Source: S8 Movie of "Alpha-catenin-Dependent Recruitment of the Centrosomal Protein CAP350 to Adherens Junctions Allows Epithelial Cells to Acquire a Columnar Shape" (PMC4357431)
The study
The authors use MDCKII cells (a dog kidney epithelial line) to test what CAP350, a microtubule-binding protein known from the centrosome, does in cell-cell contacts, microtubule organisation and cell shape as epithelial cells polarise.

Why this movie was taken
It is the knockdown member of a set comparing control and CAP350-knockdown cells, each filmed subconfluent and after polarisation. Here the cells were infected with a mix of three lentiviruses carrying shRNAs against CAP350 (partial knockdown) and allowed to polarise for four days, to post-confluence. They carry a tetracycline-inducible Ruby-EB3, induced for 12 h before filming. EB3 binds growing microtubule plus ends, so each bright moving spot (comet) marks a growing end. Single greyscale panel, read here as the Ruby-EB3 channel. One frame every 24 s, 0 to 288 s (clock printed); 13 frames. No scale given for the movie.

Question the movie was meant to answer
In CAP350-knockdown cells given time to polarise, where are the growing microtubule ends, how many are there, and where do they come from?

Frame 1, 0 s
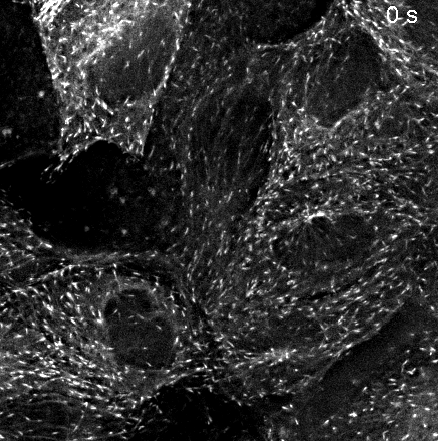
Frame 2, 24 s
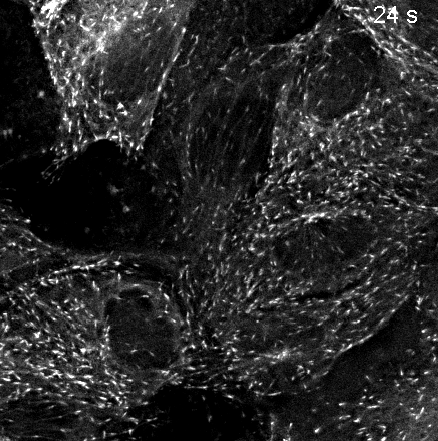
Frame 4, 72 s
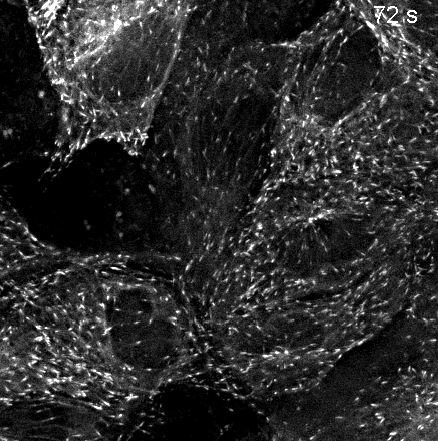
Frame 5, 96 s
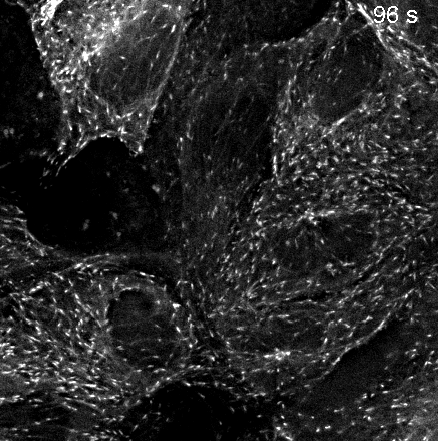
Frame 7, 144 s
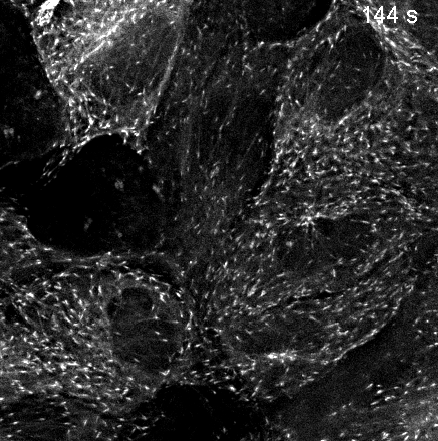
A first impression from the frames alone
A lasting centrosome-like aster in one cell, none visible in equally comet-rich neighbours. Frames: an EB3 focus holds one position on the nuclear edge for 288 s, with streaks fanning over the nucleus, while the lower-left cell is at least as full of comets but shows no fixed focus. Known: polarising epithelia generally shift toward non-centrosomal arrays, and shRNA knockdown varies from cell to cell. Inference: this cell may have kept or regained an unpolarised, centrosomal array, perhaps because it lost more CAP350 or never polarised, while its neighbours use dispersed sources. A centrosome above or below the plane in the neighbours is the main alternative.

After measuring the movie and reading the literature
Microtubule asters persist in two knockdown cells
In this sheet of CAP350-knockdown kidney cells, two of six cells that could be judged, not one, show a steady centrosome-like focus of growing microtubule ends beside the nucleus, much as the paper itself describes for this movie.

Microtubules in flat epithelial cells usually radiate from the centrosome; on polarising, the cells shift to an array along their sides. The first reader saw a lasting aster in one knockdown cell, none in comet-rich neighbours, and suggested that this cell differed in CAP350 level or polarity.

What cannot be tested comes first. There is no centrosome marker, no z-stack and no per-cell CAP350, and comets cannot be followed at 24 s intervals. What the focus is, and why cells differ, are therefore inferences.

The focus is there. On the nuclear edge of the right-hand cell its brightness over the surroundings averages 2.43 and stays at or above 2.00 in all 13 frames, against a field 99th percentile of 1.36. Nearby comets align radially more than at 99.6% of positions.

It is not unique. The adjoining lower-right cell scores higher (mean 2.75, minimum 2.34; radial score at the 99.7th percentile). Of six scorable cells, two have a clear focus, two a weak elongated band, and two (lower-left, central) none that I can see.

The measures have limits that count against me. One cell margin in this field and bright cell corners in the polarised control score nearly as high as the asters, and the radial score misses a plainly visible centrosome in the subconfluent control. So 'aster' also rests on position and shape by eye, and the absence of nuclear-edge asters in the polarised control is by eye only.

The uneven visibility needs no special cause: in the subconfluent control and subconfluent knockdown movies, too, some cells show a bright focus and neighbours do not.

The paper states the main result. The caption says comets arose from a perinuclear centrosome with detectable nucleation, and the text says the shift to a polarised array failed without cortical CAP350. Fig 7D shows this same field with both foci. Its GFP panel, by eye and blurred by a saturated neighbour, shows the aster cell no brighter than the lower-left cell, which does not favour 'lost more CAP350'. Centrosomal CAP350 is reported kept at four days, and regrowth asters appear in most knockdown cells.

My reading is that these are active centrosomes in unpolarised cells, seen best where they lie in plane against a dark nucleus. A true difference between cells is possible but untested. Staining the same cells for gamma-tubulin and CAP350 with z-stacks would decide.

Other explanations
1) First reader's version: this cell lost more CAP350 or failed to polarise while neighbours use dispersed sources. About 7%. Seen against it: a second cell has an equal focus; the paper describes the population as unpolarised; GFP marking transduction in Fig 7D panel 4, same field, is by eye no brighter in cell A than in the lower-left cell (widefield glow from a saturated cell, not measured, weak). Centrosomal CAP350 is reported kept at 4 days. For it: cells do vary, and the paper says some may not be transduced. Per-cell CAP350 is untested.
2) Real difference in centrosome activity between cells, not due to CAP350 dose (cycle stage, maturation, cilium). About 25%. Untested; S5 and S6 show similar unevenness.
3) Golgi-based nucleation or a bundle along the nuclear rim. About 10% for A, about 20% for B, higher for C and D, which are elongated and lack a radial pattern.
4) Static debris. Under 3% for A: specks exist, including one over nucleus A (x 288, y 244), but without a comet fan by eye.
Rivals 3 and 4 concern what the focus is, 1 and 2 why cells differ, so the figures do not sum to 100.

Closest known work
Nearest: PMC4357431 (source, opened): same field, same conclusion. Left over: only the count, 2 clear of 6, and the uneven visibility between neighbours, which is not explained here. PMC4357423 (synopsis, opened, passages): general account only. PMC5356440 (opened, passages): introduction describes the radial to non-centrosomal change on polarisation and says MDCK apico-basal microtubules originate from the centrosome; ninein depletion also prevents apico-basal arrays and gives larger cells, but the centrosomal focus is lost, the opposite of here. Search hits not opened: PMC7954811, PMC12697561.

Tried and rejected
Structure-tensor radiality of the mean image did not single out visible centrosomes; replaced by per-comet orientation. A strict comet filter gave few comets (n about 53-58) and the script stopped before the controls; redone. A joint detector (persistence above 1.4 and radial above 0.2) ranks A and B first and second in S8, but also returns cell margins in S8 and at least 12 spots in S7, so it fails as a stand-alone aster detector. Brightest-point stability was only mildly informative. Comet tracking not attempted at 24 s intervals.

